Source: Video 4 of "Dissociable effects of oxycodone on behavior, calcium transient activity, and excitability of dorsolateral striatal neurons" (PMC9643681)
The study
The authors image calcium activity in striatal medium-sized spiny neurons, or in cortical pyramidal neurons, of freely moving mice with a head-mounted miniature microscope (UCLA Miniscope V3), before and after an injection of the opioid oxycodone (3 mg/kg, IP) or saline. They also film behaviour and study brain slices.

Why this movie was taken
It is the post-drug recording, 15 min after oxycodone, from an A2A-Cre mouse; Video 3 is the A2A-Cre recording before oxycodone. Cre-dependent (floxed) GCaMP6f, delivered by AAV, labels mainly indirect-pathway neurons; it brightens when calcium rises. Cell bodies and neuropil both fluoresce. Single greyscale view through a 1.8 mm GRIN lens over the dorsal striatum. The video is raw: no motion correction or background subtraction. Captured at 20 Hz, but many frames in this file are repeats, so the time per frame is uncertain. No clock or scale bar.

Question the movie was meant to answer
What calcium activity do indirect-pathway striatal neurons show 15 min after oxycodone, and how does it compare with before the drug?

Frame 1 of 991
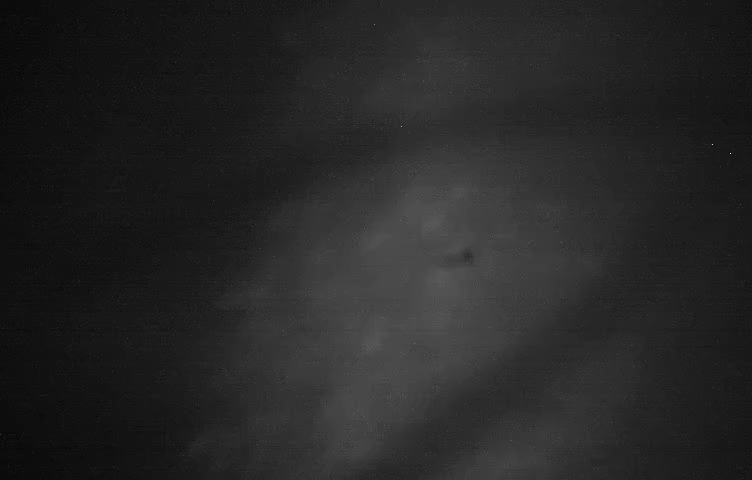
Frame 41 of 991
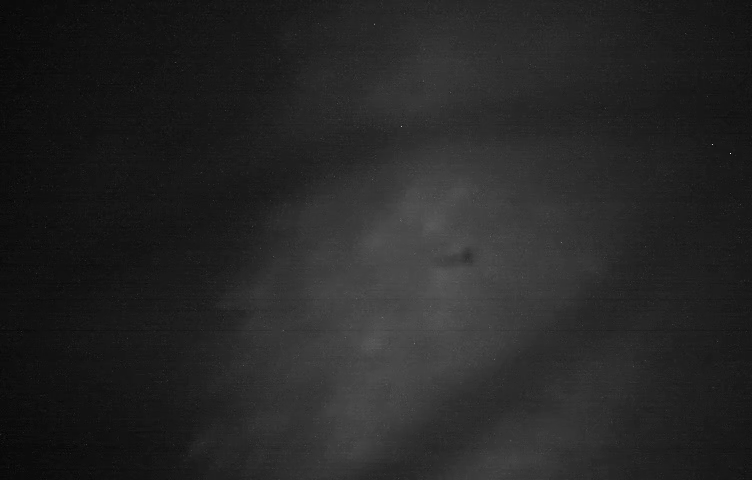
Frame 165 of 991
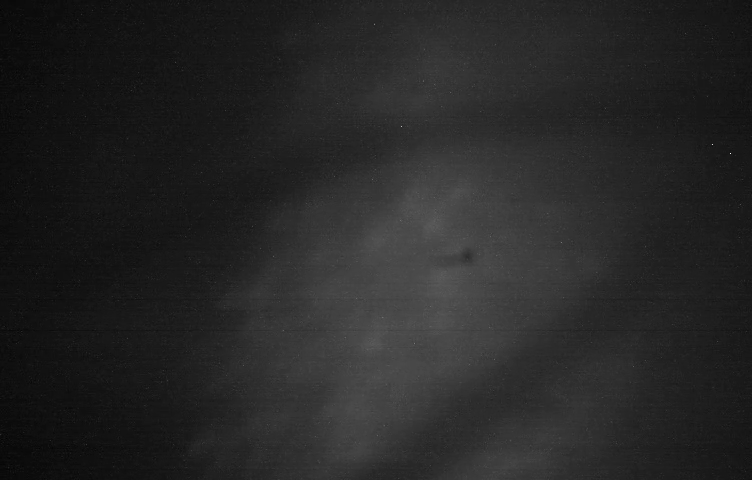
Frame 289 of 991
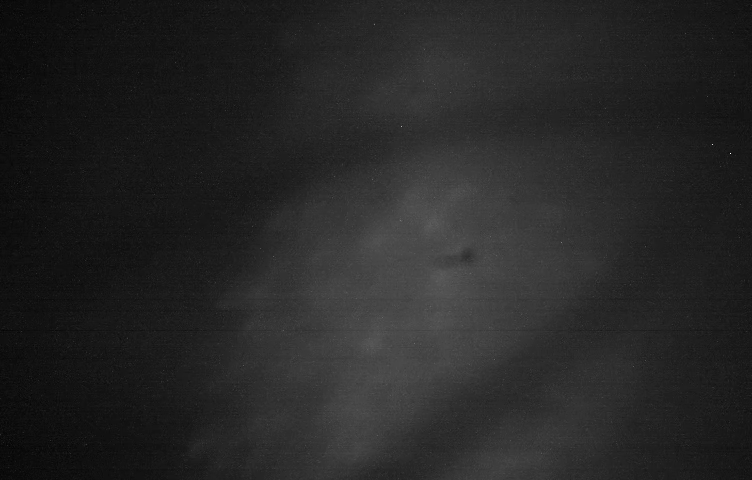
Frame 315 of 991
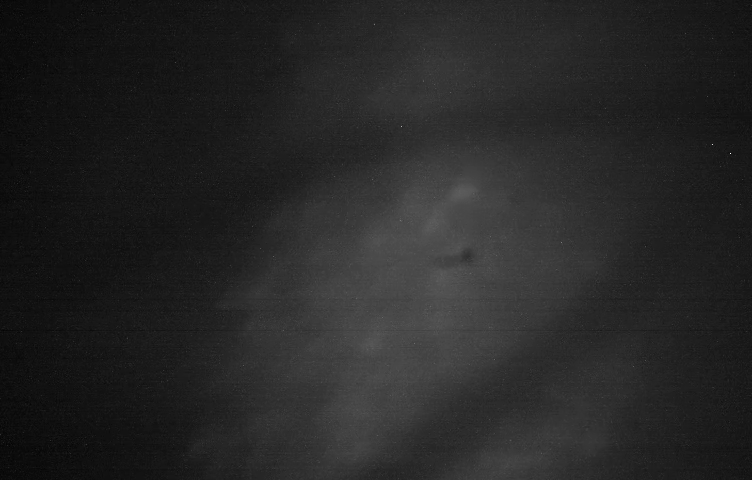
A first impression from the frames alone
Fewer neurons are recruited after oxycodone, while those that fire give transients of near-normal size. The notes count six active sites with six transients here, against about 51 sites and 138 transients before the drug by the same rule. Three of four cells active in both movies still reach about 75-90% of their earlier size, and the fourth about half. This looks like a change in how often indirect-pathway cells cross firing threshold, more than in how much calcium each burst admits. From other work, reduced glutamate release through opioid receptors or stronger D2 restraint could do that. A calmer animal could too. Four cells in one mouse without a saline pair is thin support.

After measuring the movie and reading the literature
Fewer striatal cells fire after oxycodone
In one mouse, only 4 of 54 indirect-pathway sites that were active before oxycodone were active afterwards, and those four kept about half to most of their brightness. The published paper already reports the loss of active cells, and in this clip pair a difference in movement may exaggerate it.

What cannot be tested comes first. These files hold one A2A mouse, no behaviour video and no saline movie, so drug cannot be separated from movement or time.

The observation holds. The two movies show the same field. One rule finds 119 transients at 54 sites before the drug and 8 at 8 sites after, of which five or six sites are clear. Only 4 of the 54 earlier sites fire again. Detection is not the reason: pre-drug transients planted into the drug movie at half size still yield 59 events, and noise is lower there.

So the loss is mostly silence, not shrinkage. Size in the survivors is less certain. Four of four matched cells reach 48-84% of their largest earlier peak. All are smaller, with one event each. Without the drug, a repeat event typically reaches 82% of the largest other event, with wide spread. 'Near-normal' is compatible, not shown; overall light also fell about 13%.

The strongest evidence against a drug-only reading is inside the pre-drug movie. When its image is still (frames 515-845) it has 3 events, 0.91 per 100 frames, indistinguishable from the drug movie's 0.81 (p=0.55), and the drug movie is almost as still. Evidence for a residual drop is smaller: 4 events in 121 jittery frames after the drug, 31 in 141 before.

Image stillness may mislead, however. The paper plots mice moving in about 72% of frames after oxycodone against 16% before, circling smoothly without rearing. Group data therefore oppose a calm-animal account, though I cannot check this clip.

The paper already reports the loss: A2A cells fall from about 50 to 8, with lower rates in both movement states. Saline did not lower frequency, though saline cell counts drifted down non-significantly. It proposes the glutamate-release mechanism, untested here. It plots tall surviving transients but measures amplitude only in D1 slices, where it fell 52%.

The nearest outside paper opened, PMC8163504, shows dopamine drugs changing ensemble size, with amplitude unchanged after antagonists. What remains new is a size measurement for an opioid, from four cells. The D1 pair did not repeat the drop and was uninformative; the cortical pair showed no collapse.

Verdict: real, ordinary and largely in the source paper. The amplitude half is underpowered, and the example clips are confounded by movement pattern.

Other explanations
1. Movement pattern or clip choice alone, about 20%. FOR: Video 3's still epoch matches Video 4 in jitter and rate. AGAINST: jittery stretches still differ, 4/121 v 31/141 frames; mice as a group moved far more after the drug. Jitter is only a proxy and neuronal brightening can contaminate it.

2. A calm or sedated animal, about 5%. AGAINST: movement, distance and velocity rose in 8 oxycodone videos. FOR: the image in this clip is mostly still.

3. Uniform amplitude shrinkage below threshold, below 5% as main cause. AGAINST: planted half-size events are recovered (59 events). FOR a small part: 4 of 4 matched cells are smaller.

4. Focus shift, lower light, compression or poor detection, about 5%. FOR: debris changed shape; baseline about 13% lower everywhere. AGAINST: equal mean-image sharpness (0.0247 v 0.0252), lower noise, planted events recovered. Planting was after encoding, so it does not test losses from video compression.

5. Time or injection, not drug; not testable in the movies. FOR: plotted saline counts fell roughly 45 to 25, not significant. AGAINST: saline transient frequency did not fall.

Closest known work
PMC9643681 (source, opened): nearest. Same drug, dose, cell type and movies; reports fewer active cells and lower A2A frequency and plots tall surviving peaks. Left over: in vivo transient size is not quantified or stated.

PMC8163504 (eLife 2021, opened): two-photon imaging; dopamine drugs change the number of spiny neurons recruited during locomotion, with mean transient amplitude unchanged after D1/D2 antagonists; high-dose agonists and nomifensine shrink both ensembles. Same: ensemble size separated from amplitude, indirect pathway included. Different: not an opioid; head-fixed with controlled movement.

PMC6541437 (eLife 2019, opened): mu-opioid agonists suppress thalamic but not cingulate input to dorsomedial MSNs in slices. A candidate mechanism only.

Barbera et al. 2016, cited in the source, not opened: less D1 and D2 population calcium after cocaine despite more locomotion.

What is left as new: only a preserved-size measurement for an opioid, from 4 cells in 1 mouse.

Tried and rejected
Thresholds of 0.02-0.04 admitted noise and keyframe events (879 v 533 at 0.02), so I used 0.06 with 0.05 and 0.08 as checks.

Registration scripts failed and were replaced; a check was a syntax error, rerun as 18.

Nearest-jitter window matching gave 5 v 29 events (global) and 5 v 55 (debris) over 16 windows. I do not rely on these totals: Video 3 windows are reused, jitter may be inflated by activity, the last frames are cut, and the two proxies disagree on some windows (one Video 3 window has debris jitter 0.081 but 1 event). In the fine bins of a check, one low-jitter bin (0.02-0.03) showed slightly MORE active area in Video 4 (0.052 v 0.041).

The D1 pair did not show a drop with my rule, unlike the paper's D1 counts.

